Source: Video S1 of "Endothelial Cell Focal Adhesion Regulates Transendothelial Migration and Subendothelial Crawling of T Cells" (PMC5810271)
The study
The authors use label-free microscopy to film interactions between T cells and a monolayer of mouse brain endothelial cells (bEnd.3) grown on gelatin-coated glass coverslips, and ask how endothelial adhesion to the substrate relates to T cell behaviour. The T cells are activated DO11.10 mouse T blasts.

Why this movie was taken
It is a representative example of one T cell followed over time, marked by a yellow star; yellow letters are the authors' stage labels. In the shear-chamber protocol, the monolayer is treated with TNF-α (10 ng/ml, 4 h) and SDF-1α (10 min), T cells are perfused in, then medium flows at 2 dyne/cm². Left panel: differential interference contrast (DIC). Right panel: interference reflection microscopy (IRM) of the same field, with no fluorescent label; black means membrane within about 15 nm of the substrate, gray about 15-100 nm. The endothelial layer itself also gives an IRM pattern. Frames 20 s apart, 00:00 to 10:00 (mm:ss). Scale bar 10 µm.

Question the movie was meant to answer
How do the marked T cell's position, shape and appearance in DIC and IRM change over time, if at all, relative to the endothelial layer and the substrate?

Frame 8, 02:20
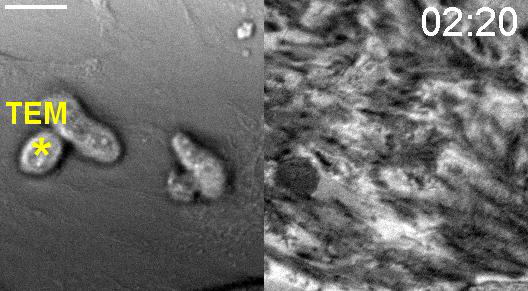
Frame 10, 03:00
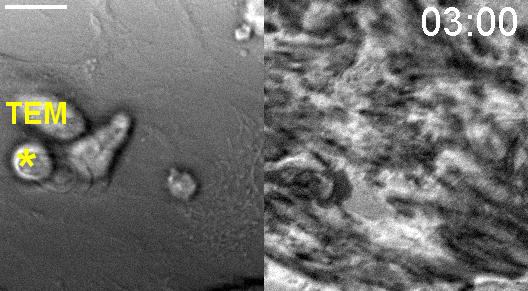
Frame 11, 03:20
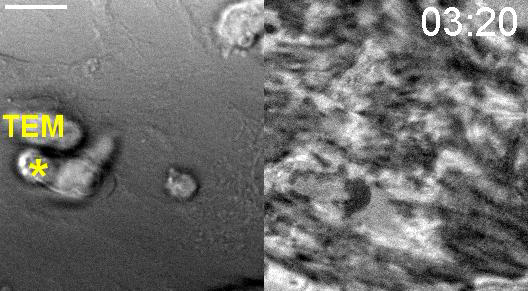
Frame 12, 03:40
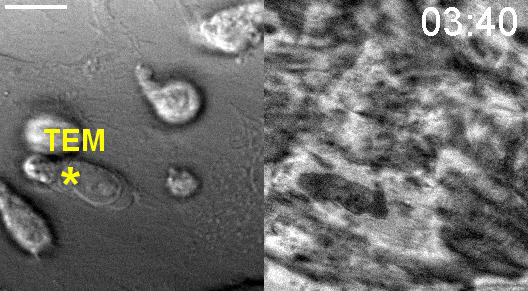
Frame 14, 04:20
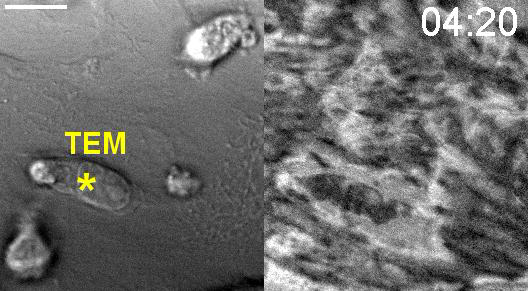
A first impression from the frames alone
A featureless gray zone appears in the same 20 s as the first footprint and precedes the T cell front for minutes. Seen: at 02:00 this ground has bright patches and a few streaks. At 02:20 a smooth, even gray area sits beside the first dark disc. It then grows along the route, stays ahead of the DIC outline, and by 06:00-07:20 is a sharply bordered, tapered strip running along the flank and past the front. Both bright and dark texture are lost, so this is not simple darkening or brightening. Known: IRM contrast depends on membrane-glass spacing and weakens with height, so even gray can mean a flat membrane at constant height or one too high to give fringes. Inference: the T cell may open a pocket by raising endothelium before its body arrives, by a stiff front, trapped fluid or pressure, or it may send out a very thin, non-adherent lamella. Either would be a distinct way of making space under a vessel wall.

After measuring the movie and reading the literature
Vessel lining may lift before T cell arrives
In two of three filmed T cell entries under a layer of blood-vessel cells, the layer's attachment pattern ahead of the T cell was replaced by even gray before the cell arrived (20 seconds to about two minutes earlier), which suggests, but does not prove, that the layer had already come up off the glass.

What cannot be tested here comes first: no membrane is labelled and IRM at one wavelength gives no absolute height, so "lifting" is inferred and its cause unknown. What is seen is loss of the endothelium's adhesion pattern ahead of a T cell, in two of three testable entries.

After leaving the blood, a T cell must work its way between the endothelial sheet and the glass. In IRM the sheet is a mottle of dark adhesions and brighter, higher membrane. In the main movie, at 02:20, a small patch beside the first dark footprint turns from textured to smooth (SD 21.8 to 8.0, within about the lowest 5% of other ground). Smooth area near the cell reaches about 30 µm2 by 05:20, while far ground stays under 1%. Pixels the cell will later cover are smooth gray in 0.1% of cases 200 s before arrival and 34% at 40 s before; the same map over T-cell-free ground never exceeds 6%. Six of eight path patches pass through this state, though two of them were already smooth and merely bright. The zone outlasts the first reader's range, to frame 31.

I favour a raised endothelium (about 65%). Bright and dark ground converge on one gray. That gray also occurs without a T cell in it: in one of two vacated spots and where a pseudopod withdrew in Video 2. The outer border has a bright rim in seven of seven sections of one strip, as for a membrane climbing from the glass. A thin T cell lamella remains the main rival (about 20%).

Several measurements go the other way. Video 2 shows no lead: ground was textured one frame before the pseudopod arrived. In Video 3 the lead is clear in three of eight patches; part of the channel was smooth at the start, and off-channel texture dipped briefly too. One vacated spot in the main movie regained texture.

The paper reports widening after passage and says intensity hardly fluctuates before (Fig. 6C). Its averaged intensity could hide a loss of texture; its Fig. 6A(ii) shows the zone, unmarked. TIRF work on neutrophils finds endothelium firmly bound. Path dilation by leukocytes is a known idea. What is left as new is timing and reach: a change before arrival, micrometres ahead. Two-colour membrane labels with multi-wavelength IRM would decide.

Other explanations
1. Thin, non-adherent T cell lamella filling the zone: about 20%. For: adjacent, grows with the cell; DIC could miss a sub-100 nm sheet. Against: same gray where no T cell remains (1 of 2 ROIs, and Video 2), no DIC edge at the outer border, one site switched within 20 s.
2. Endothelium loosens or retracts by signalling, without force from the T cell: about 10% as sole cause, may contribute. For: smooth ground without a visible T cell in Videos 2 and 3. Against: far smooth area does not rise in the main movie.
3. T cell follows gaps that already exist: under 10% in the main movie as sole account (its route was bright or streaked at frames 1-7, though two path patches were already even); a real contributor in Video 3.
4. Focus, scaling, compression or a luminal cell overhead: about 3% in the main movie. Far texture is unchanged and the frame 12-20 zone is clear of luminal cells; at frames 9-11 a luminal cell is close by. Slight focus change is possible in Video 3.

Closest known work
PMC5810271 (source, read in full) is nearest: widening of the subendothelial space and weakened adhesions, but measured after passage. Left as new: loss of texture ahead of the cell, before arrival. PMC8167051 (keyword passages and Discussion): neutrophils, TIRF with labelled adhesions; endothelium stays firmly bound, adhesions intact, disputes the source paper's detachment; this counts against broad lifting, though it measured adhesions, not membrane height. PMC4800500 (keyword passages): same group, DIC and IRM of T cells under endothelium; passages returned do not describe a zone ahead. PMC12889812 (preprint, keyword passages): neutrophils dilate a path between epithelial cells by central actin; same general idea, different tissue, no gap ahead of the cell in the passages read. PMC8437435, PMC8039384 and PMC10238207 were seen only as search openings.

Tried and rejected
Gain, drift and repeated frames rejected. First segmentation took in endothelial adhesions and gave weak results in both movies (main 17% smooth at -60 s against a control maximum of 11%; Video 3 8% against 7%); replaced in the main movie only. A simultaneous lift along the whole Video 3 channel, suggested by the kymograph, was not borne out. The bright bottom-left corner (189-236, SD 15-32) is too textured to serve as a bare-glass reference. The inner rim (5 of 7) does not exclude a lamella. In the first draft I put site (142,243) about 3 µm ahead of the front; by eye it is about 5 µm.

